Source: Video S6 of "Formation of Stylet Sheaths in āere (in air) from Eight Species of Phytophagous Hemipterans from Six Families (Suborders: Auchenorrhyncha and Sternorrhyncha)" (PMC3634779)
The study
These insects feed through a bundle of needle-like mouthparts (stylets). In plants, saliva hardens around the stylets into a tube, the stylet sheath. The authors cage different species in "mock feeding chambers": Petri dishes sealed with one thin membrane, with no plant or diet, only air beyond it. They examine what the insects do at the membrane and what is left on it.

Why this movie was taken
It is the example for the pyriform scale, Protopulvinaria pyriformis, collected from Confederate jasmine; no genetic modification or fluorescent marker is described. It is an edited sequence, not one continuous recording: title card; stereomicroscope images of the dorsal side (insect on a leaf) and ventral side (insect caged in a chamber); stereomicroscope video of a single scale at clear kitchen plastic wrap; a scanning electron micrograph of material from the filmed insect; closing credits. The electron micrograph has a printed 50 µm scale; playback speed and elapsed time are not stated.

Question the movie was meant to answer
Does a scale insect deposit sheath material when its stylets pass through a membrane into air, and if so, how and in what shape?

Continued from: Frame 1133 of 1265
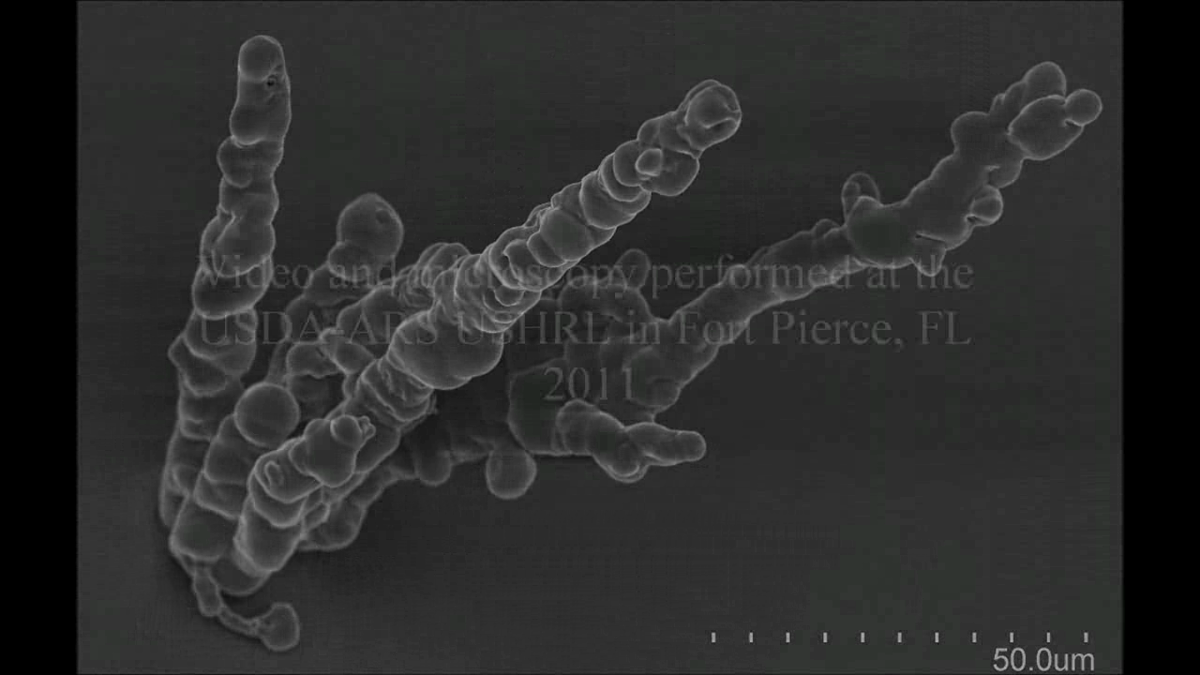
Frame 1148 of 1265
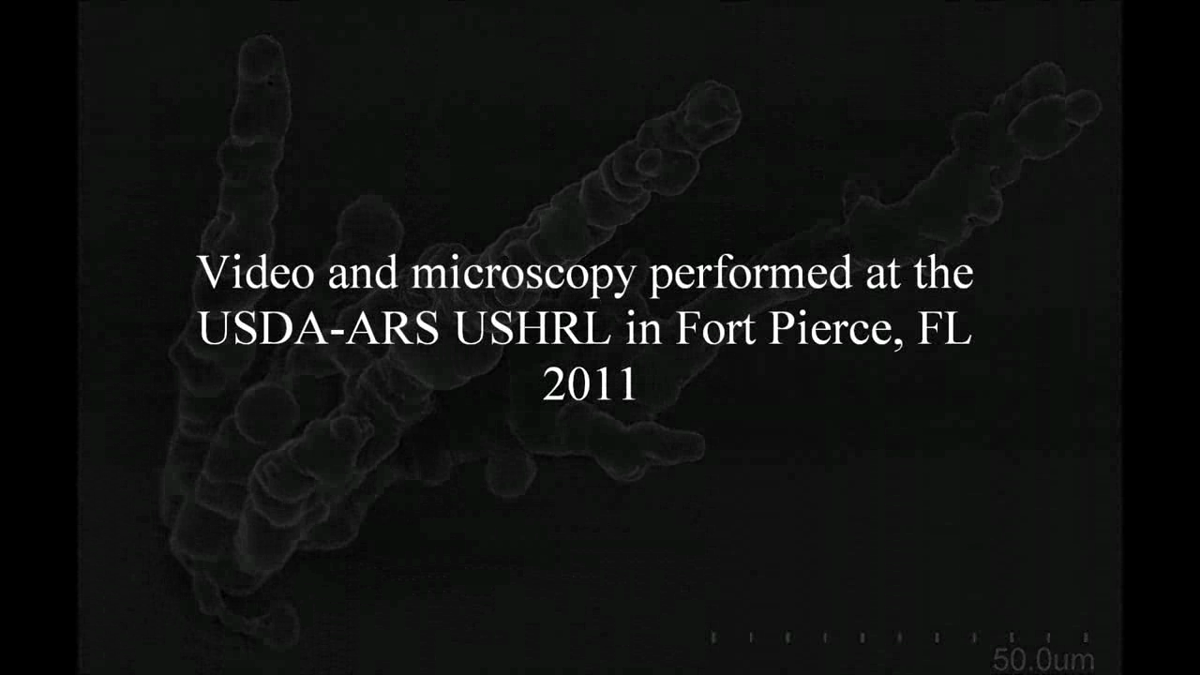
The scale's sheath shows the same arms, beads and side knobs in the same positions while the still micrograph fades almost completely behind the credits, so the dimming is editing, and one still picture says nothing about stability over time.

One more possible stylet exit belongs to this fading micrograph. The rounded end bead of the short arm behind the upright one carries a small dimple, perhaps where the stylets withdrew and the saliva closed behind them. A trapped bubble or a dent from drying could look the same, and a surface image cannot show whether a canal lies beneath. A short stub on the near side ends in a cluster of tiny knobs, which would fit very small portions of saliva released with little stylet advance.

These details add to the case for repeated small secretions, but they come from one finished deposit. The order in which the arms were built, and how fast the saliva set, remain unknown.

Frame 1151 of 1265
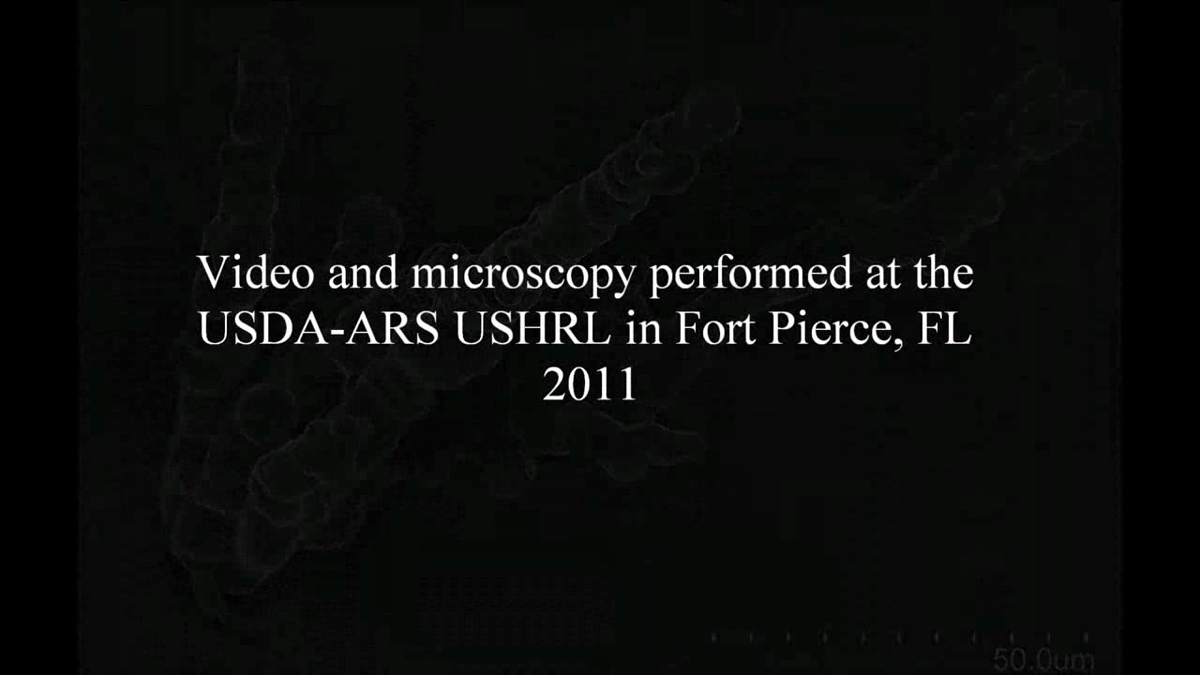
The scale's sheath shows no change. The outlines of the arms and the rounded beads at their crowded base stay in register as the still micrograph fades almost to nothing behind the credits, so the loss of detail is an editing fade, not breakdown of the saliva.

The better evidence for a solid sheath comes from comparing the two views: the live video already showed lumpy, self-supporting arms in air, and material from the same insect kept a branched, beaded form in the electron microscope. The gelling saliva had therefore probably set through much of its thickness rather than only skinning over, though the preparation is not stated and a firm outer shell could also hold the shape. Stylet movement, saliva release and setting time remain unseen.

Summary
The pyriform scale feeds through flexible stylets and secretes gelling saliva that sets around their path. The title (frame 17) announces sheath formation, but the movie shows the finished product. The dorsal portrait (from about frame 146) shows a flattened, probably mature female with marginal wax on jasmine. The ventral still (frames 320–431) shows a branched, beaded deposit near the mouthparts. In the live focal sweeps (about frames 457–930), sheath arms project from a shared base into air, and no arm grows, no stylet moves and no droplet appears. Deep in the body, a motionless hairpin leading from the mouthparts (about frames 583–613) is probably the looped stylet bundle in its pouch. The micrograph of material from this insect (about frames 938–1151) resolves several arms made mostly of overlapping rounded beads. The arms are roughly 6–14 µm wide, and the longest spans about 90 µm in projection. The saliva therefore set into a self-supporting solid without plant tissue. The form suggests repeated small secretions as the stylets advanced, partly withdrew and changed heading, but the order and timing are unknown.

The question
Partly answered. Yes, this scale deposits sheath material in air: the focal sweeps place the branches beyond the ventral surface, and the captioned micrograph identifies an air-formed sheath (clearest at frames 965–1118). The shape is also clear: a multi-branched cluster of beaded arms with rounded ends, side knobs and at least one slimmer stretch with shallower segments. How it is made is not shown. Pulsed secretion along successive stylet paths is the best inference from the overlapping beads and forks. Two outside cases support it: aphid sheath beads are attributed to single pulses of gel saliva (PMC3462764), and captions in the striped mealybug movie of the same study say partial stylet retraction lets it begin a branch. Neither proves it for this species, and uneven continuous flow remains possible in places. One insect on plastic wrap, with no elapsed time, gives no rate, setting time or frequency.

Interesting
1. Bead size varies, and the far arm has a slim shaft of long, shallow segments before its knobby end (frame 965). The insect may vary saliva volume against stylet advance. The variation is clear, but its cause is uncertain. High-speed imaging of stylet tips during deposition could match each bead to a pulse and a step.

2. The far arm and a short forked branch seem to leave a second hub away from the likely puncture (frame 1118). The stylets may withdraw only partway before probing again, perhaps because air offers no cue to stop. Confidence is low to moderate, because projection could mislead. Three-dimensional imaging, and counting branches in air against sucrose or host extract, would test this.

3. The hairpin inside the body (about frames 583–613) may be stylet held in reserve. If so, its length should fall as an arm advances and rise as the stylets withdraw. Confidence that it is the stylet loop is moderate. Filming loop and sheath together through the translucent body would test this.

4. Pits, a dimple and a raised rim mark some beads (frames 1118–1148). They could be open or sealed stylet exits, or bubbles or drying damage. Confidence is low. Serial sections or focused-ion-beam tomography would show whether a canal lies beneath.

